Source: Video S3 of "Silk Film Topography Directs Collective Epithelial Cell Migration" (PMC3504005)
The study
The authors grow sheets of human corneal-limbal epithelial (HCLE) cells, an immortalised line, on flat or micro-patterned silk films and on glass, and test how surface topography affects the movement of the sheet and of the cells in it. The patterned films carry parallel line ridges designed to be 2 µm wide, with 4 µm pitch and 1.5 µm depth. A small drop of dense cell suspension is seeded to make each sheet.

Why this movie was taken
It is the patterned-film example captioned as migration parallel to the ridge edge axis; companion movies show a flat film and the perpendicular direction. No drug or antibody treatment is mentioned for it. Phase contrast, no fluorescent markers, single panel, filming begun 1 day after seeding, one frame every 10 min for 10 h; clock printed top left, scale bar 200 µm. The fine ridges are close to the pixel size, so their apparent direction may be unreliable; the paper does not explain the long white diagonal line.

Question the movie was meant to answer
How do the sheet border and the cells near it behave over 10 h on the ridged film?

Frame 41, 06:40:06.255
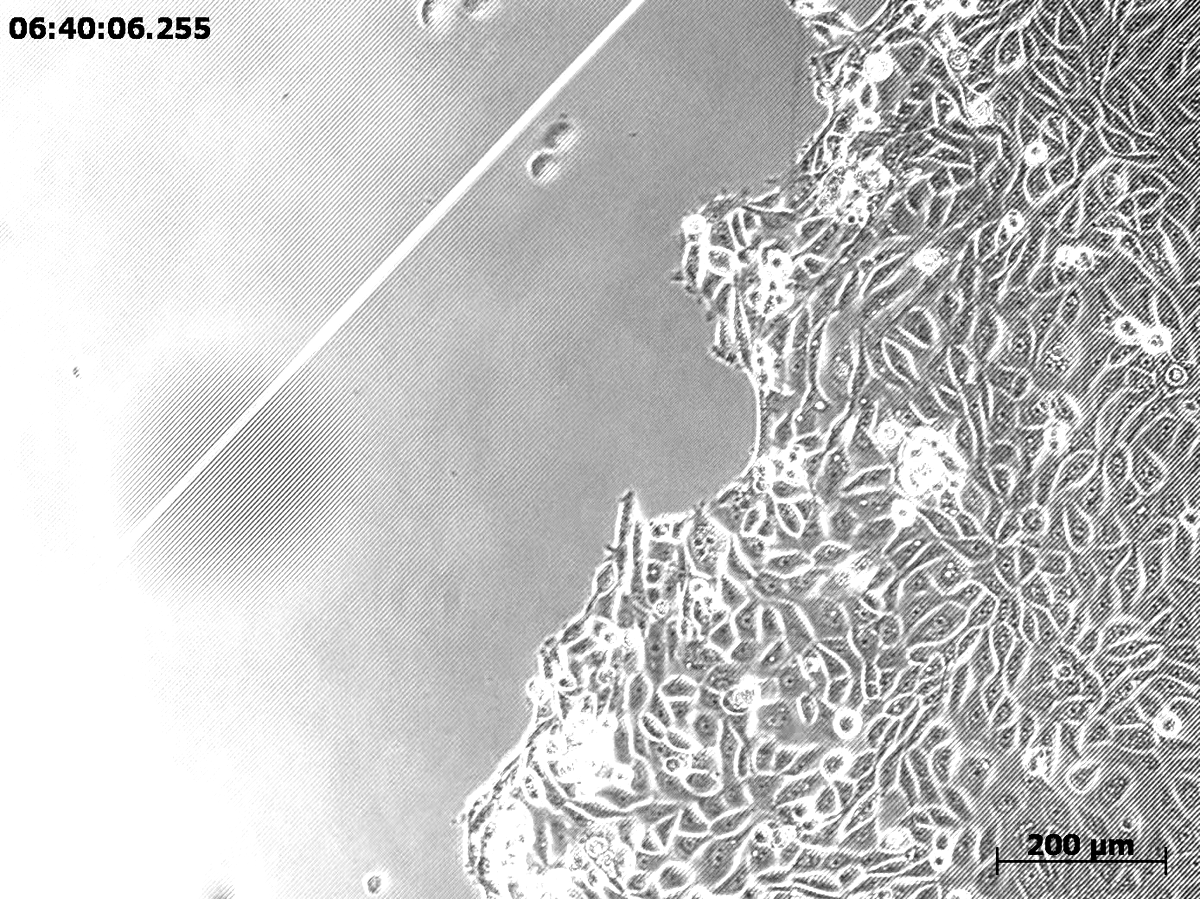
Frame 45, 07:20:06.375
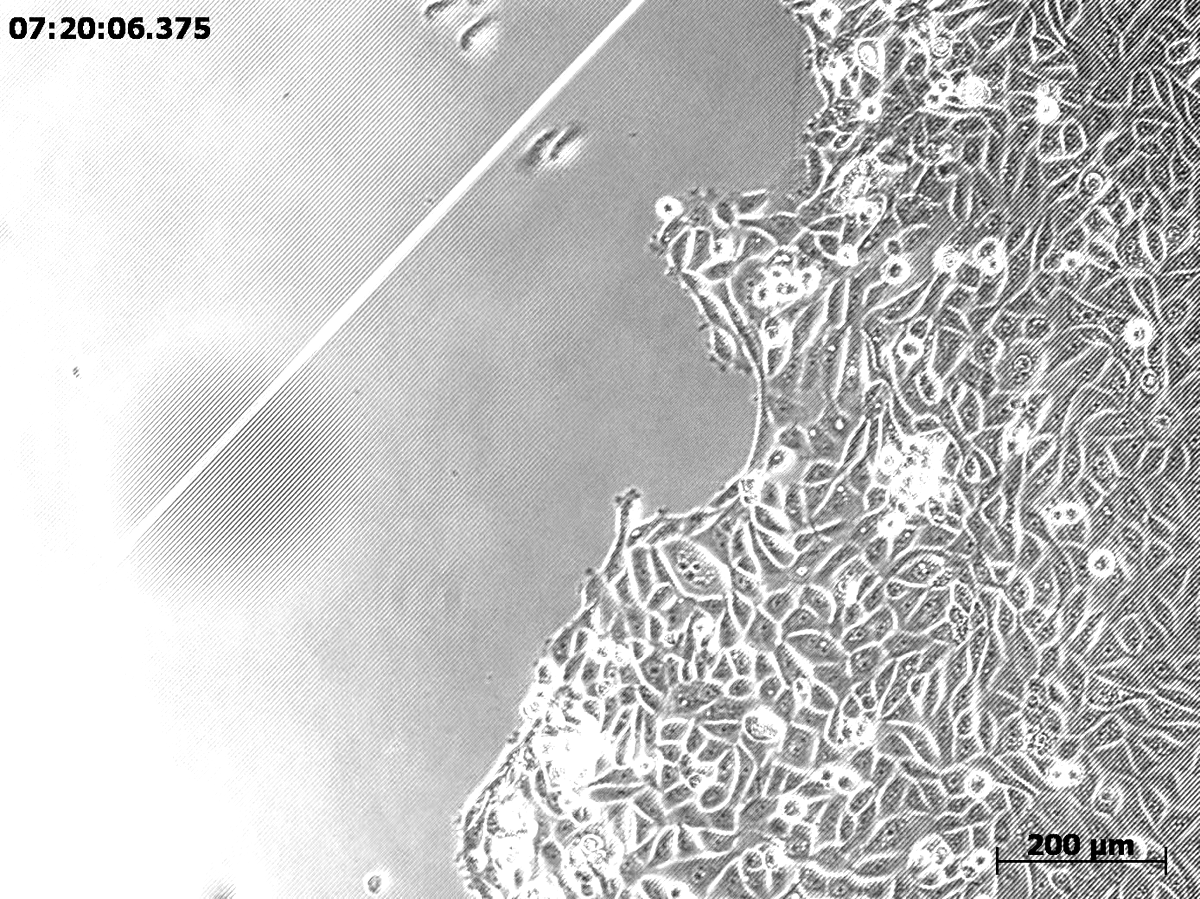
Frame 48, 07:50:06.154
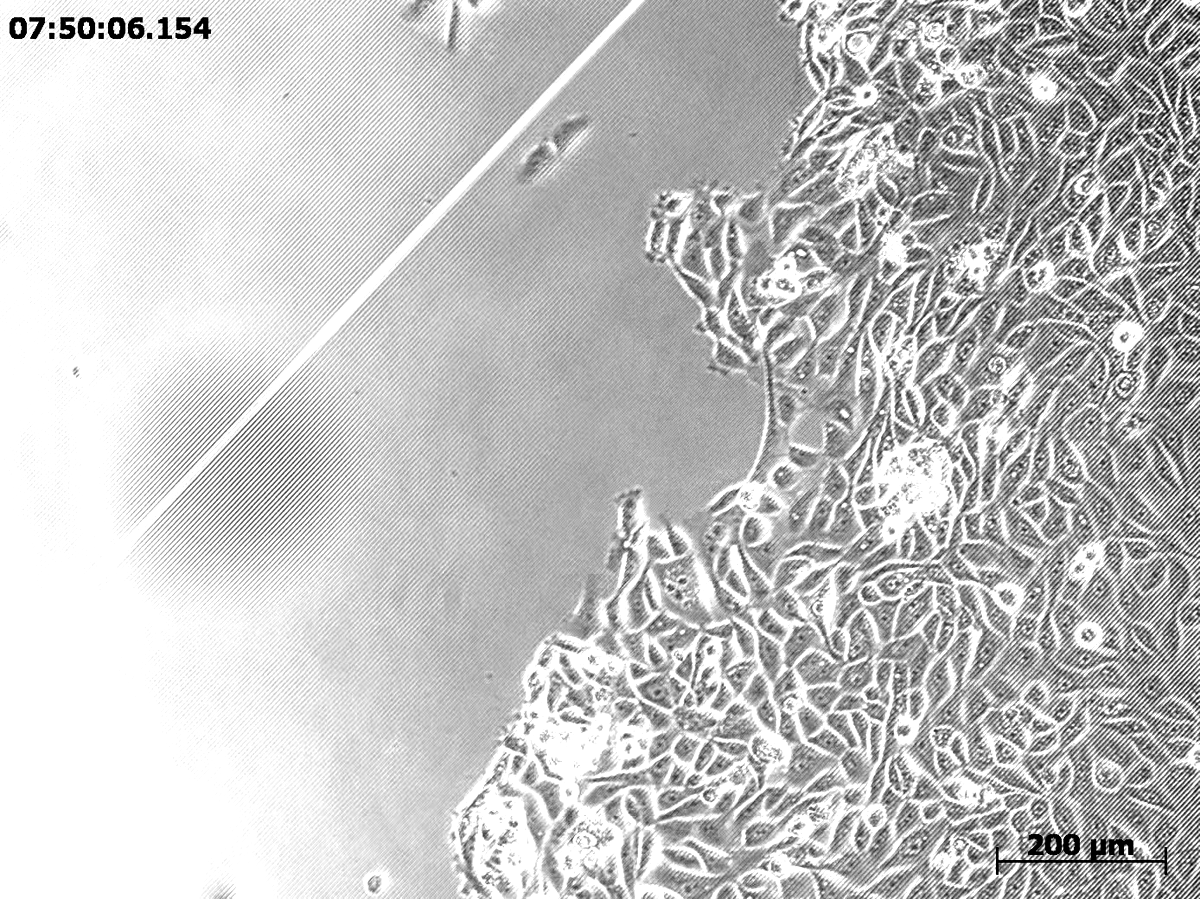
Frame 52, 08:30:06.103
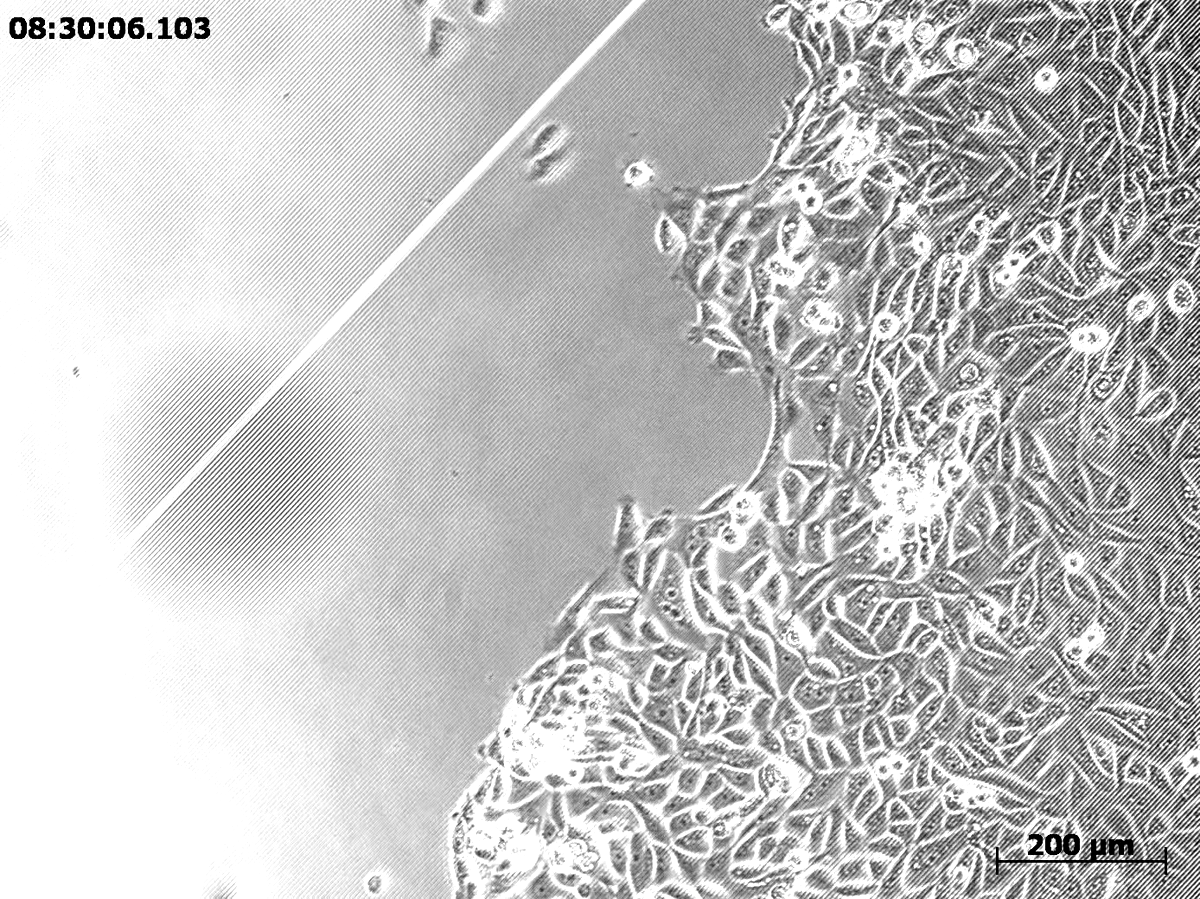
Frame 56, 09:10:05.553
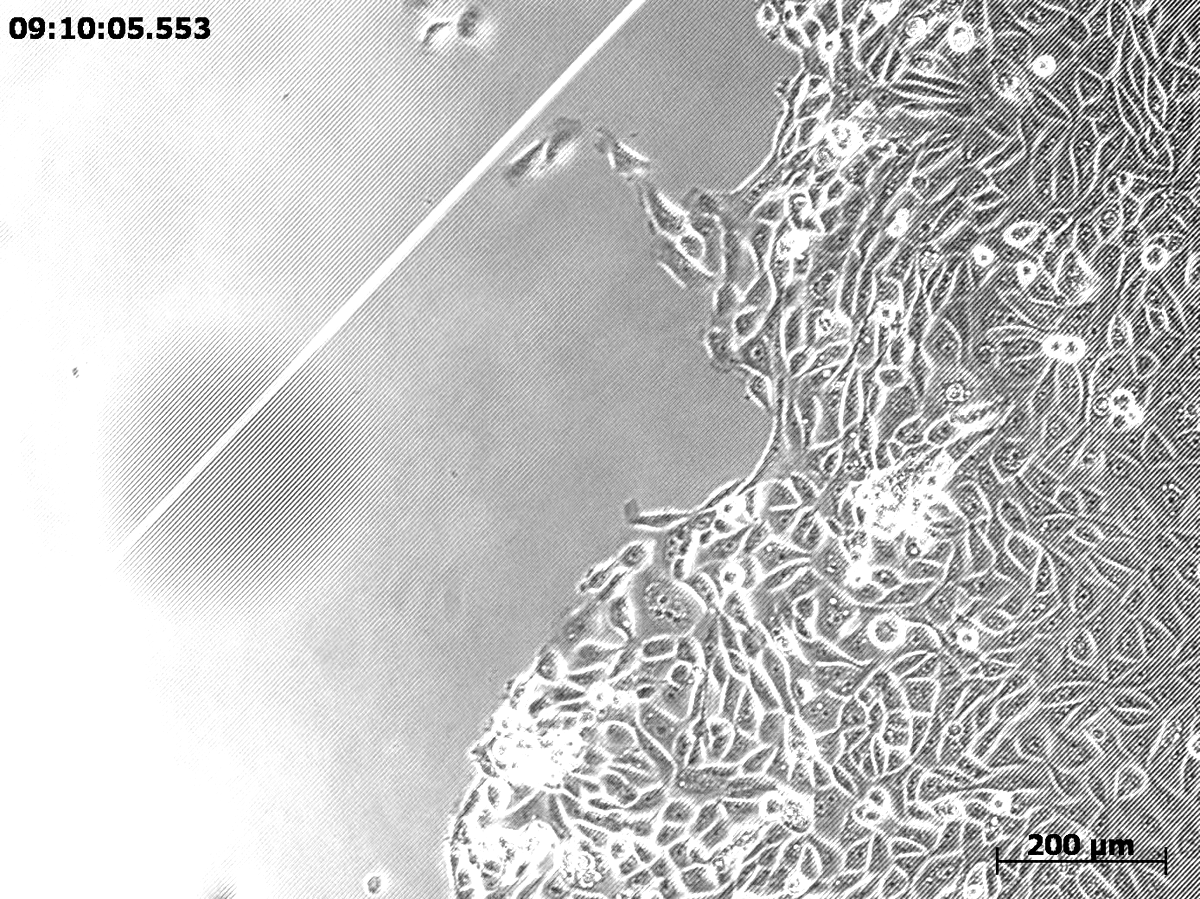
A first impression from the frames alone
Neighbours form an aster around a long-lived round cell and doublet. Two bright bodies become hard to separate by about 07:00 and a single round body by 07:20, with thin processes or elongated neighbours converging on it. It is a doublet by 08:30 and is still rounded at 10:00, whereas many doublets here flatten in 10-30 min. Mitotic cells are known to keep junctional and retraction-fibre links. The persistence and radial order are unusual and could mean delayed abscission or respreading, cytokinesis trouble, a local contractile centre, or two cells held above the layer. The two-to-one-to-two sequence may also be one cell leaving and another dividing.

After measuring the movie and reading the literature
A long-rounded cell body amid radial neighbours
In one spot of one movie of a moving sheet of human corneal-type cells, a bright body stayed rounded for more than four and a half hours, looked double, then single, then double again, and had neighbours pointing at it like spokes; no inward pull was detected, almost no other long-rounded body had spokes, and its cause cannot be told from these images.

This is one body in one of three movies. What it is cannot be settled: there is no DNA, membrane or depth signal, and the decisive tests cannot be run on phase contrast with saturated halos.

Seen: two bodies touch at frames 36-41. One, already a doublet, flattens at frames 42-44 and joins the layer. So the fusion suspected near 07:00 is a pair respreading beside another body. That other body is bright and rounded or two-lobed from frame 33 to the end, at least 280 min. It has its own two-one-two sequence: cores 20-23 um apart at frames 34-36, one round blob by frame 38, and cores parting from 10 um at frame 50 to 18-19 um at frames 55-56. Three dated divisions nearby lengthened within one frame. Three of five followed events lost their doublet in 20-30 min, but one stayed bright for over an hour and one to the end, so slow respreading is not unique.

Spokes: with ridge moire removed, radial order averages 0.21 over four hours. No shifted interior position of 467 reaches that, and 0.6-0.8% of flow-carried positions do. Against the whole field p is 0.012, which fails correction for the 28 long-lived bodies tested; none of the 28 passes. The body was also chosen because it looked radial. I therefore treat the spokes as present but possibly a chance point in the pattern.

Pull: order was as high at frame 37 as later, did not rise when the second doublet appeared, and local flow did not converge although an imposed contraction was recovered. The contractile-centre reading gains no support; static tension is untested.

Identity: I prefer a poorly spread pair overlapping in projection (0.42). After correcting for tissue flow, the frame 38 blob lies 3.6 um from the earlier pair's midpoint and 9.8 or 13.6 um from either lobe. But the method's error on the intact body is 6.7 um median and reaches about 11.5 um, and furrow regression predicts the same midpoint. The doublet axis did not turn, and the round phase is wider than a stacked pair should be. Prolonged mitosis with slow respreading (0.27) and cytokinesis failure (0.18) remain open.

All eight figures of the source paper were opened and none shows this; the Methods and Results read do not mention it. Rounding and respreading kinetics and extrusion near orientation defects are published. What remains is one ambiguous case, of low interest.

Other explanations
1. One cell in prolonged mitosis (f38-49, about 2 h), dividing at f50-55, daughters slow to respread; the early second lobe is another cell that left. For: near-spherical, then longer and slightly narrower, as in real divisions; stable axis; C1 and C3 show slow respreading occurs here. Against: gradual parting of cores; no departing cell seen; midpoint test leans against it without excluding it. Probability 0.27.
2. Cytokinesis failure: pair at f36 collapses to one body by f37-38, then cleaves again or shows two nuclei from f50. For: two-one-two cores, midpoint match, round blob slightly larger than C1, C2 and C4 before division (about 1200 against 980-1060 um2). Against: second cleavage after about 2 h without respreading is odd; no DNA evidence; edge-cropped before f36. Probability 0.18.
3. Contractile centre causing the aster. For: spokes last hours. Against: no convergent flow with a passed control; 26 of the other 27 testable long-lived bodies have p > 0.05. Static tension untested (needs laser cutting). Probability 0.06.
4. Cell-in-cell between sisters. For: adjacent cores in one halo. Against: no engulfed outline, and side by side again later. Probability 0.03.
5. Ridge moire or display artefact: rejected; spokes survive removal of the ridge frequency and the body moves across the field with the tissue. Probability below 0.02.

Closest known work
Nearest opened: PMC7614879 (passages): mitotic rounding, division and respreading kinetics, retraction fibres guiding respreading, altered by loss of substrate adhesion. Same: rounding, division, respreading. Left as new: only a single unexplained multi-hour rounded body with a two-one-two core record, not a mechanism.
PMC10112887 (passages): model extrusion near +1/2 and -1/2 nematic defects, citing epithelial experiments. Same: raised cell near singular orientation. Differs: half-integer defects and completed extrusion; here aster-like, no extrusion seen.
PMC10372565 (passages): cell crowding at +1 defects imposed by ridges, fibroblasts. Differs: parallel ridges, epithelium.
PMC5505699 (passages): mitotic de-adhesion and entosis in adherent epithelium. Differs: Cdc42 depletion and true engulfment.
PMC6702736 (abstract only): poor adhesion delays abscission, some cells binucleate. Differs: detached fibroblasts.
PMC8478414 (abstract only): radial alignment at the edge of confined fibroblast patterns. Differs: no confinement.

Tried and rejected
Merger of the two bodies at about 07:00: rejected, A respreads. Aster as a general property of rounded cells: rejected; mean 0.010 +/- 0.108 over 110 tracks (main) and 0.003 +/- 0.116 over 89 (perpendicular). Persistence alone as unusual: rejected; tracks of 22, 28, 29 and 56 frames exist without significant radial order. Inward flow: not found, control passed. Midpoint test: favours a pair that collapsed in place but is not decisive. In-plane rolling: not seen at f50-60. Automatic doublet lifetimes discarded because tracks broke (median 4 frames). The first flow-carried null crashed and was redone.

